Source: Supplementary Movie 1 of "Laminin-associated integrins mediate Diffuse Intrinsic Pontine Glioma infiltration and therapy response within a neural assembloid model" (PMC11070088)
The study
The authors ask which extracellular matrix proteins and integrin receptors matter for the behaviour of DIPG, a paediatric brainstem tumour, using patient-derived cell cultures on coated plastic and tumour spheroids fused to human neural organoids.

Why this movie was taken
It belongs to a set of four comparing spheroids on plastic coated with laminin, fibronectin, collagen-IV or collagen-I. This one shows a spheroid of SU-DIPG-XIII-FL cells (from a frontal lobe metastasis of one patient), without knockdown or drug, placed on flat tissue culture plastic coated with laminin (50 µg/mL). It is a single-panel brightfield time-lapse in greyscale, with no fluorescent marker, taken on an inverted microscope with a 20X objective and a live-cell incubator. Frames are 20 min apart over 24 h (73 frames). No clock is visible in the frames shown. Scale bar 200 µm.

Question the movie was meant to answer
How do the spheroid and its cells behave on this coating over 24 h, and when do any changes occur?

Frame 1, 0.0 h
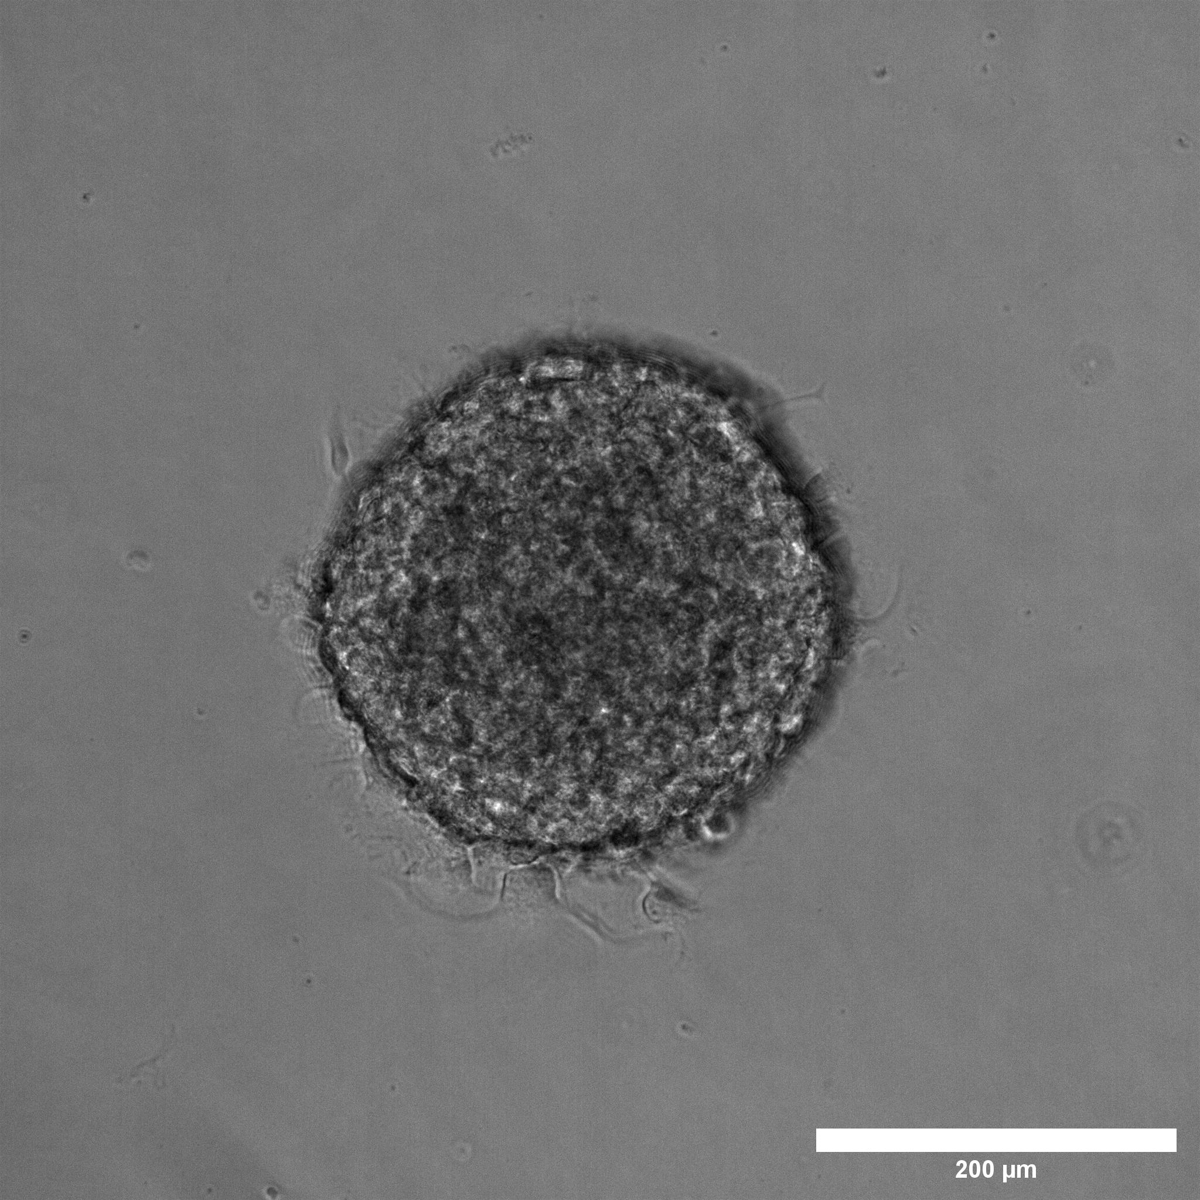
The spheroid is a compact ball of SU-DIPG-XIII-FL glioma cells, about 290 µm across, held together by cell-cell adhesion and probably by matrix the cells make themselves. It rests on laminin, a basement-membrane protein that in brain lines blood vessels. In other work, the laminin receptors pair α3, α6 or α7 mostly with β1, and α3β1 and α6β1 have been associated with glioma invasion (PMC7037280); such integrins link laminin to the actin cytoskeleton. Engaged integrins promote actin-driven protrusion at the front, and the new adhesions give myosin something to pull against. The experiment therefore sets cohesion within the ball against traction on the plastic: if adhesion to laminin wins, rim cells should crawl outward; if cohesion wins, the ball should stay round. Brightfield shows position and shape only, so integrin use must be inferred.

At this first time point the spheroid is still intact and nearly round, with a dense, light-scattering core several cell layers thick, yet its basal rim cells have already engaged the substrate. Thin processes and flat, faint, curved-edged sheets resembling lamellipodia reach tens of micrometres onto the plastic, most clearly along one flank and more sparsely elsewhere. At least two cell bodies already lie just beyond the rim, one on the flank with lamellae and one spindle-shaped on the opposite side, so attachment and the first exits began before recording started. Otherwise the surrounding laminin is free of cells.

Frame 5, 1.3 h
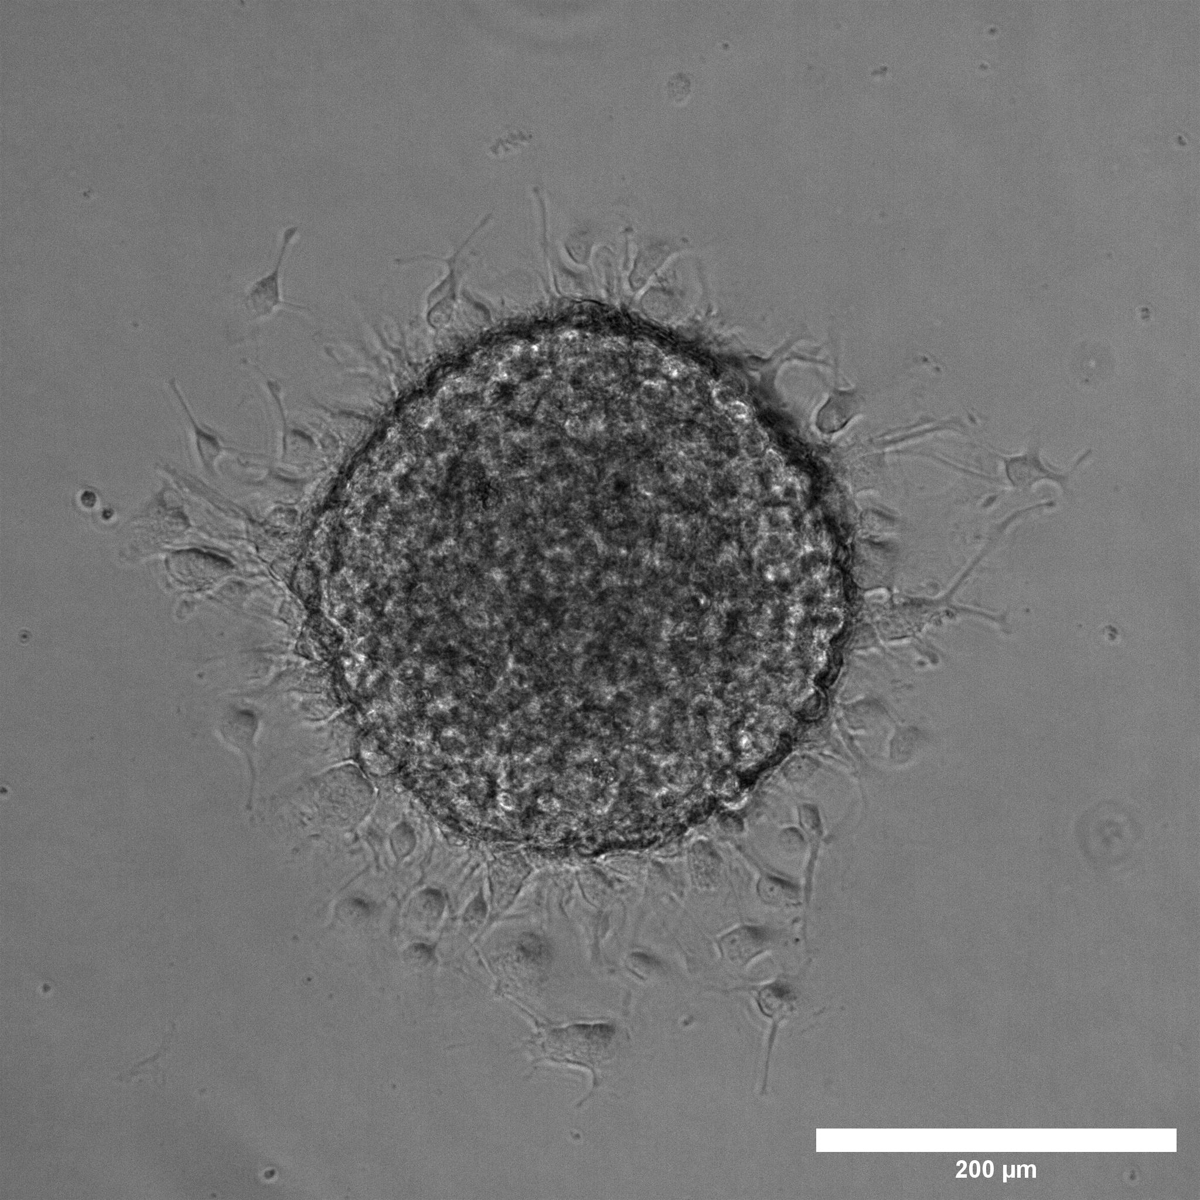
Adhesion to laminin is already winning at the rim: glioma cells are leaving the ball and crawling onto the coating in number within the first hour. Processes lengthened around most of the perimeter by 0.3 h, and many more cell bodies followed the few already outside at the start, first on the flank that had broad lamellae. By 1.0-1.3 h more than twenty bodies surround the ball, the farthest about 100 µm from its edge. Cell division cannot add so many cells so quickly, so this is migration.

Many emigrants have a compact body and one or two long, thin processes, some branched, while others spread flat. The process probably explores and anchors through integrins before actomyosin pulls the body forward. Some cells still trail strands toward the ball, whereas others stand apart, so cells seem to escape largely as individuals rather than as a continuous sheet.

The core remains cohesive and is only about 5% wider, perhaps from early flattening, though a focus shift could contribute.

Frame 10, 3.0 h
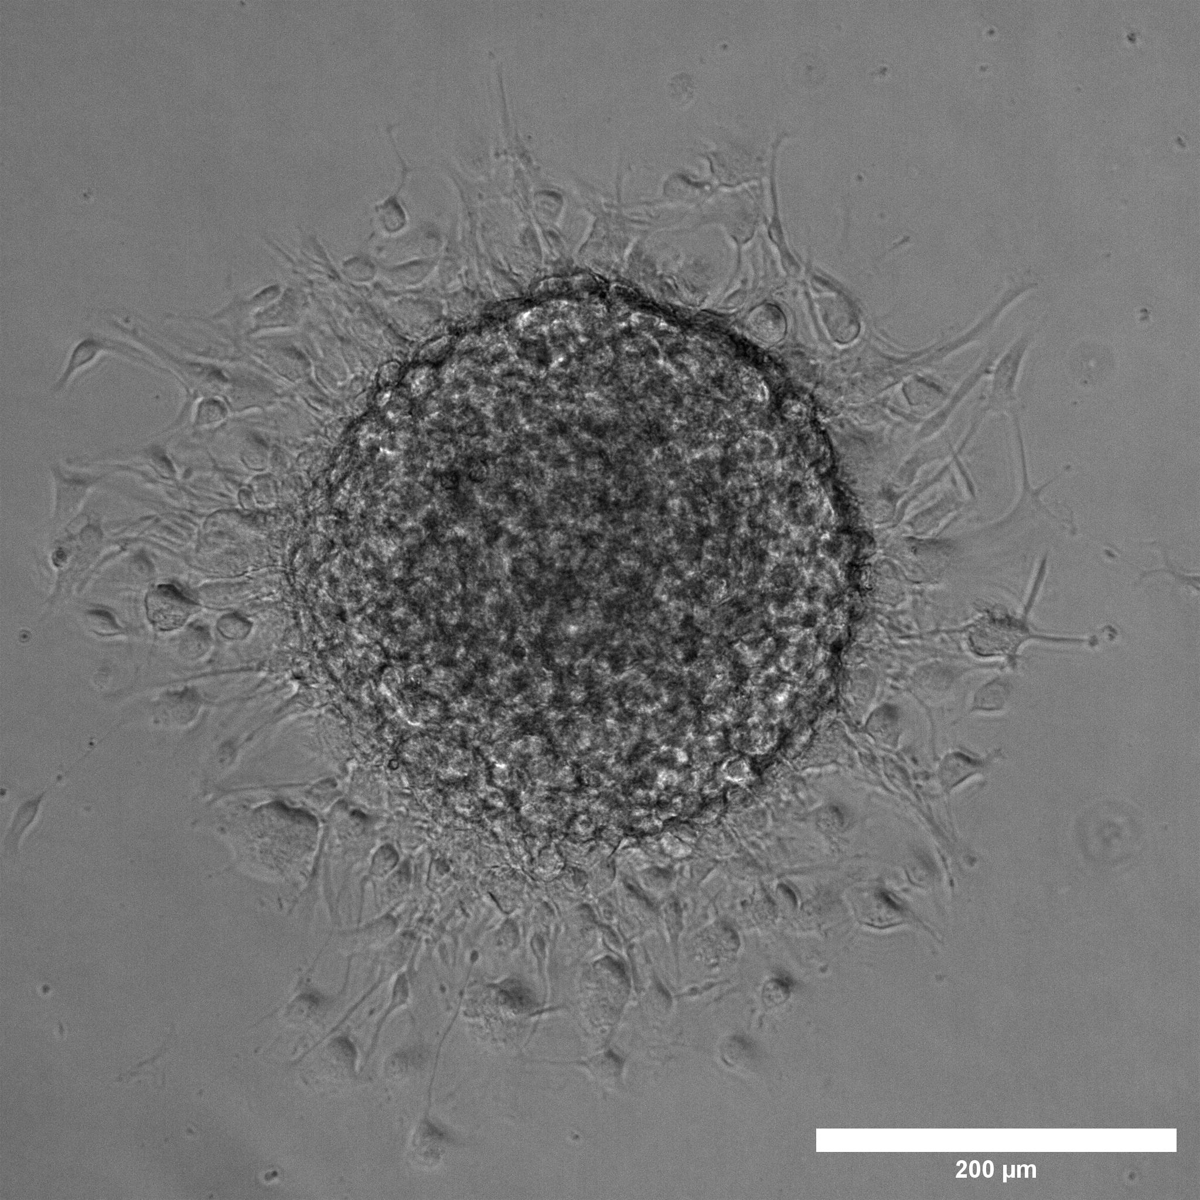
Emigration has gone from scattered escapees to sustained outflow, and the glioma cells now form a halo around the whole spheroid. Rim cells keep replacing those ahead of them, so the flanks that were sparse at 1.3 h have filled in, while the farthest cells have moved from about 100 to 170-180 µm beyond the edge. Leaders I can follow travel at roughly 60-90 µm/h, behind thin processes. A few broad, flat cells barely move, so motility varies between cells.

Most processes point radially although the coating is presumably uniform. Crowding or contact repulsion may therefore steer cells toward free laminin, though a secreted gradient could do the same. Gaps between bodies still favour loosely connected individuals over a sheet.

The core has widened by about another 5%, to nearly 320 µm, despite losing cells, and its sharp border is breaking into separate rounded cells. This strengthens the case for flattening and loosening at the base, although its height is not visible.

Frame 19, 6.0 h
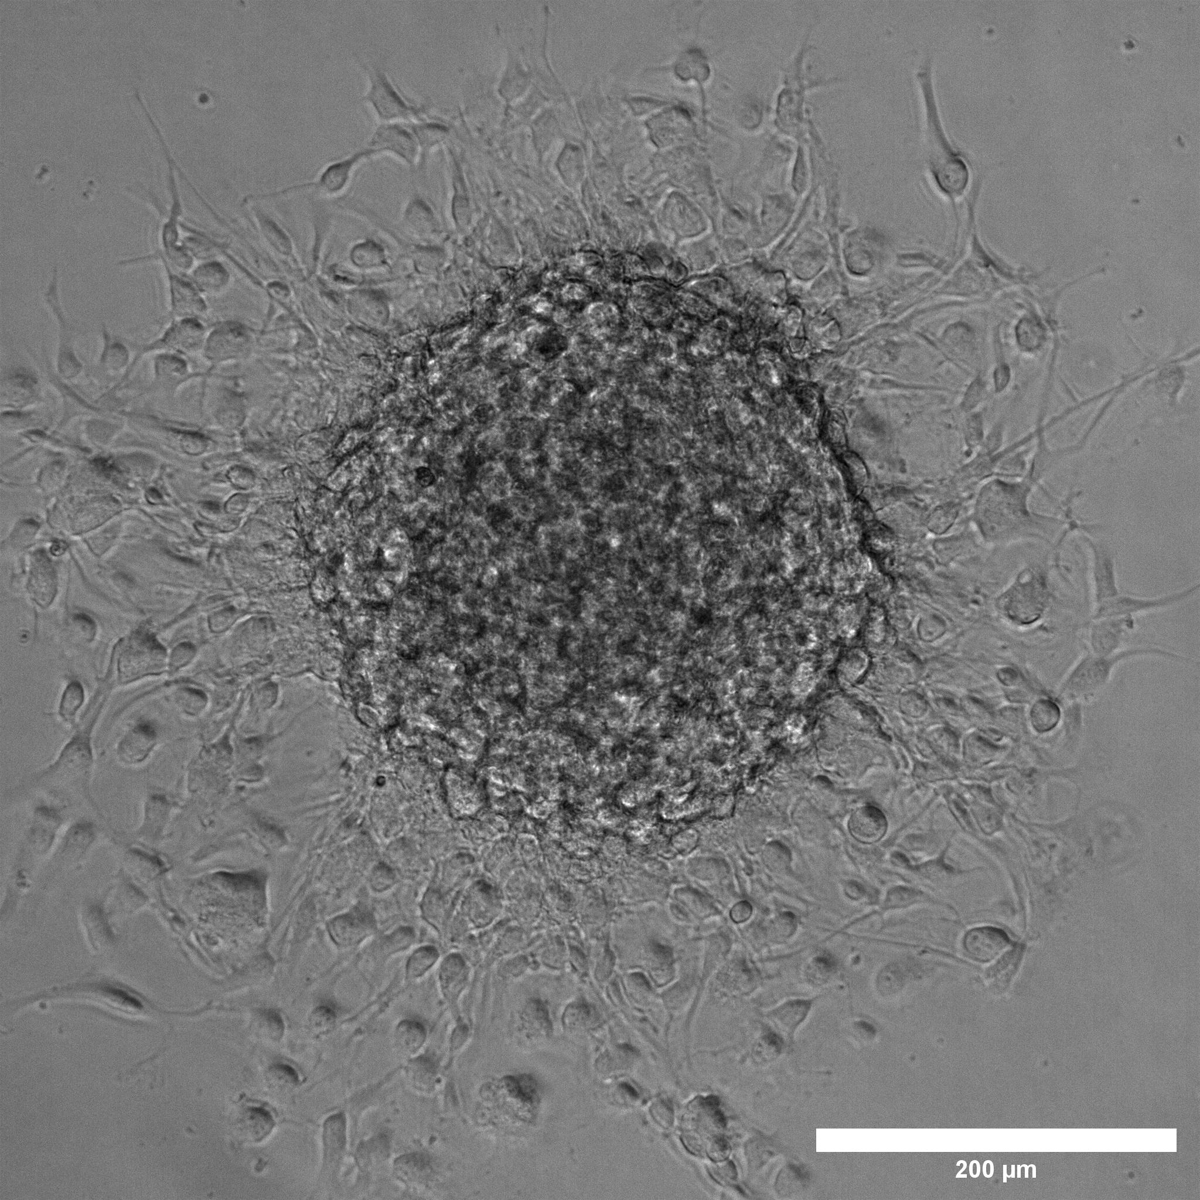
Outflow of single glioma cells continues while the core holds together, so migration onto laminin is now running without the ball collapsing or spreading as a sheet. Cell bodies around it have roughly doubled to well over a hundred, and leaders on several sides have reached or left the field, so front speed can no longer be measured there. The slower flank, with bodies about 60-70 µm out at 3 h, now has them beyond 100 µm. A broad, granular cell moved only about 45 µm in 3 h, confirming the spread in motility.

The core itself is travelling: its centre has slid about 40 µm since 0 h, away from the flank with the earliest broad lamellae, while marks on the plastic have moved less than about 3 µm. The whole ball is therefore probably being towed by unequal traction around its rim, although unequal flattening could contribute.

Farther out, several cells lie sideways and their long processes touch or cross neighbours, so radial guidance probably weakens where crowding eases. The core's widening, which I read as flattening, has stalled near 320 µm. Its outline has become more angular and its rim more loosely packed with rounded cells, perhaps because emigrants pull on it.

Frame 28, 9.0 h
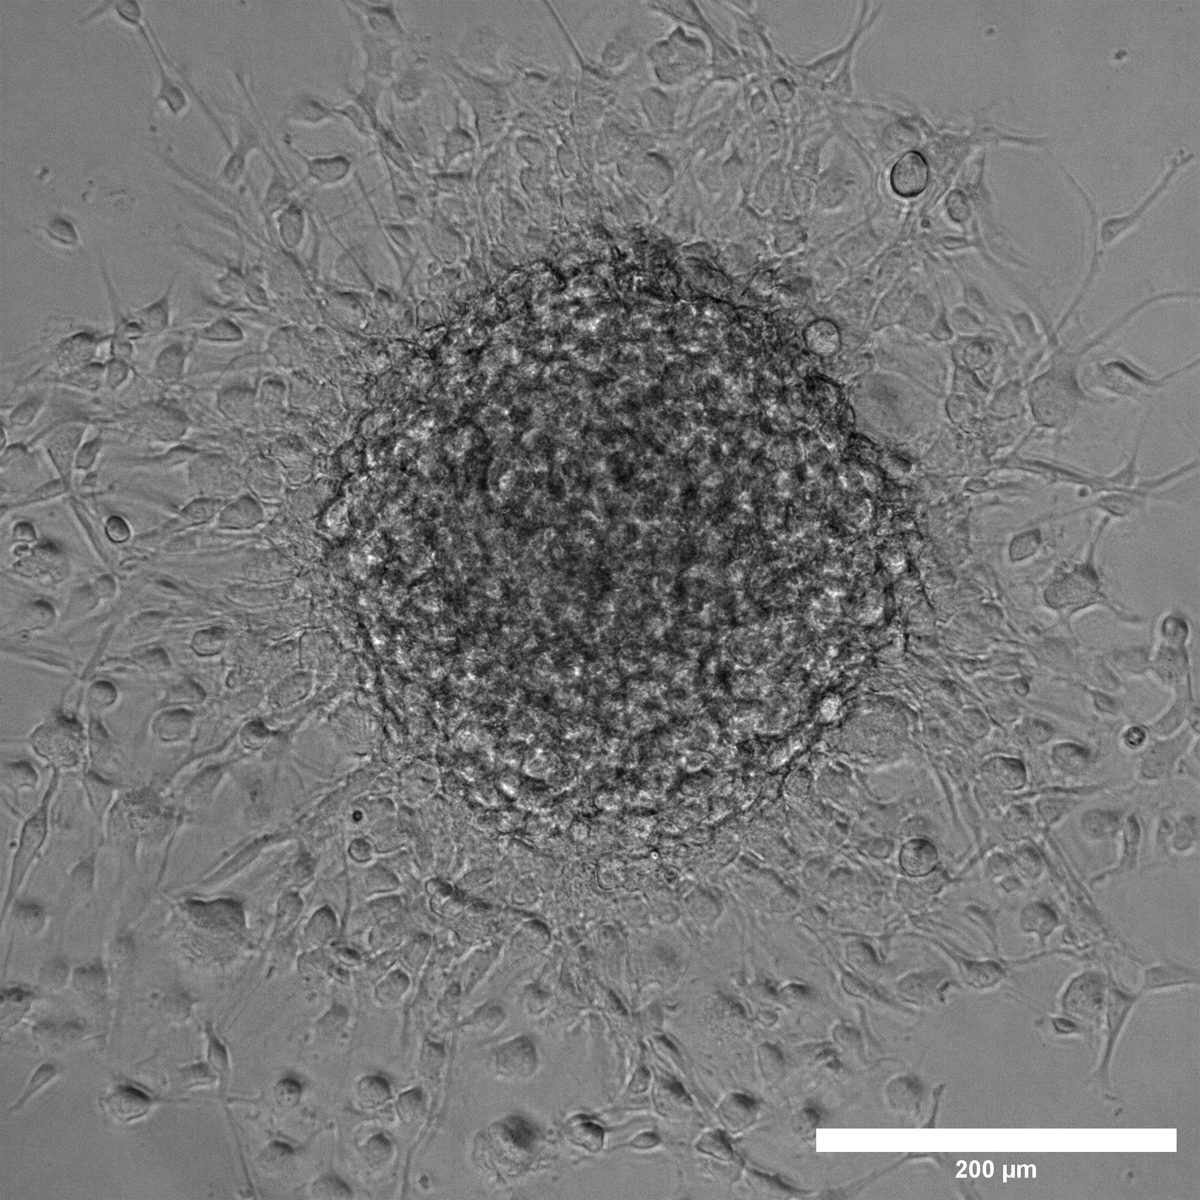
Migration onto laminin continues, and the glioma cells are now spreading most visibly on the flanks that had lagged. There, the halo has thickened and its outermost bodies have moved from roughly 100-130 to 150-190 µm beyond the core. That net advance of about 20 µm/h is well below the early leaders' pace, but faster cells may have left the field, so it does not prove slowing. Over the whole visible field, bare laminin has fallen from about a third of the area outside the core at 6 h to about a sixth.

Many outer cells now overlap, with long processes touching neighbours or running along common lines. Free laminin is scarcer, so these contacts probably redirect migrants as much as the coating does; they do not show that the cells are coupled. Motility remains uneven: broad, granular cells have shifted only 15-20 µm in 3 h.

A rounded cell at the rim has stayed round for about 3 h without dividing, so poor attachment or stalled mitosis is likelier than ordinary division. Another rounded up within the halo at about 8.3 h, possibly to divide.

The core remains near 320-330 µm, still balancing cohesion against emigration. Its slide has carried its centre about 55 µm from where it began.

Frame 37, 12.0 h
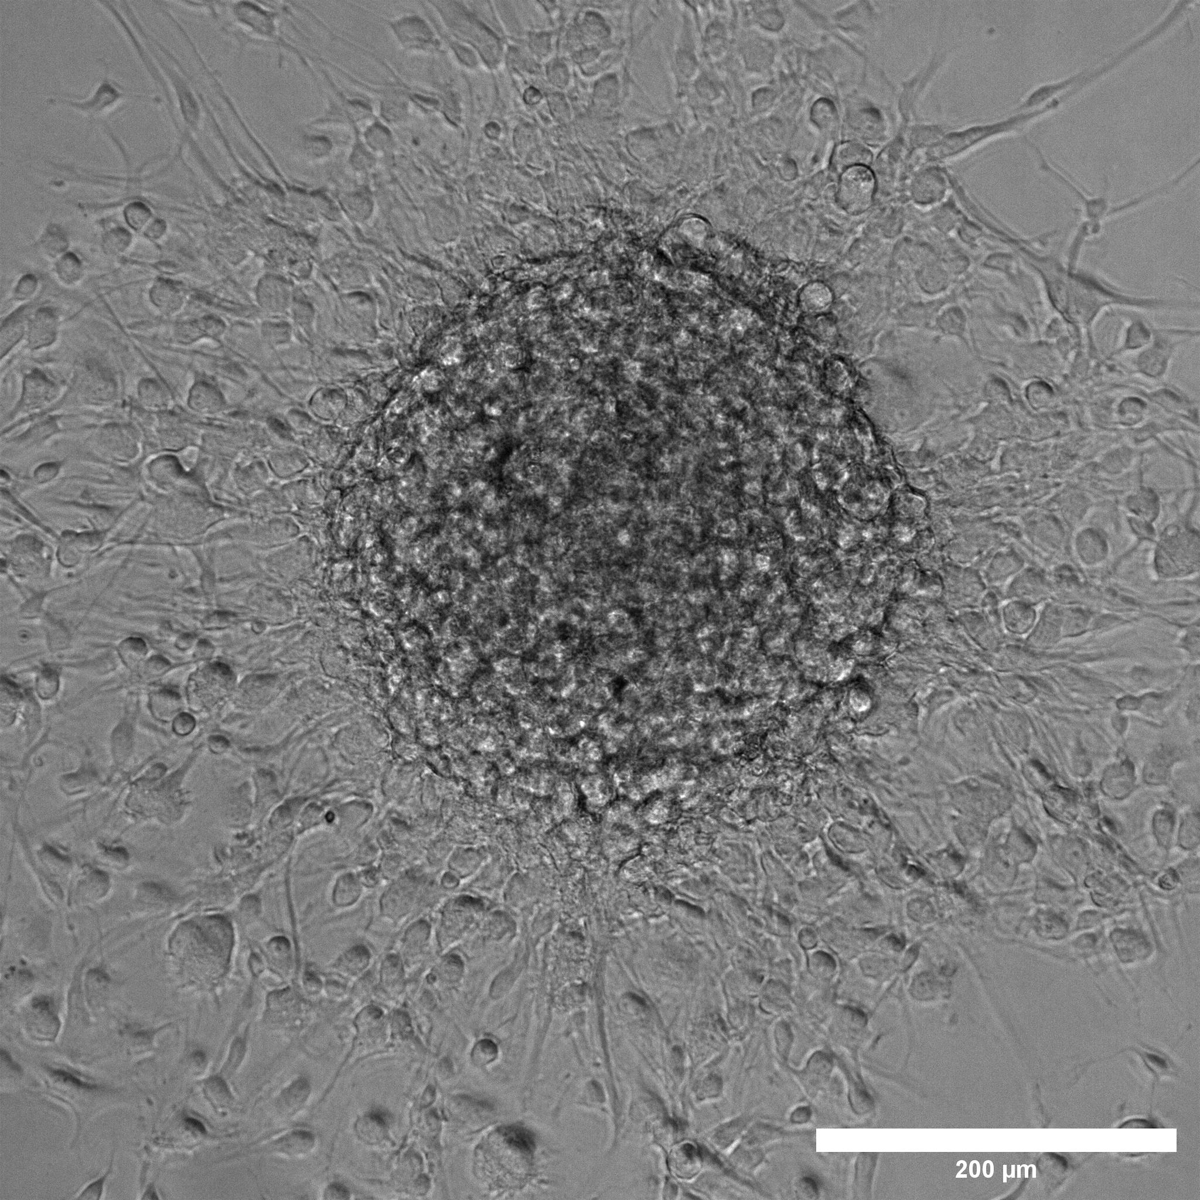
The glioma cells keep leaving along laminin and are covering more of it, but unevenly. Bare laminin outside the core has dropped from about 17% to 11% of the visible area since 9 h, and the halo near the core has thickened with compact bodies. The outer lower right flank is the exception: cells there moved on and arrivals only just replaced them, leaving it nearly 30% bare. Contact guidance may help explain the pattern: where the halo thins, cells align end to end along processes over 100 µm long, perhaps following one another. The large granular cells have moved only about 10-15 µm.

The round rim cell is still undivided after about 6 h, which makes ordinary mitosis very unlikely. The rounded halo cell has not divided visibly either: it has repeatedly lengthened and rounded up without separating into two, while creeping roughly 25 µm back toward the core. That fits a weakly attached, squirming cell better than one in mitosis. Small rounded pairs appear elsewhere; some may be daughters, but I cannot exclude neighbours meeting.

The core stays near 330 µm. Its cells shift position within it, and a small dark spot, either a cleft or debris, persists from about 10 h.

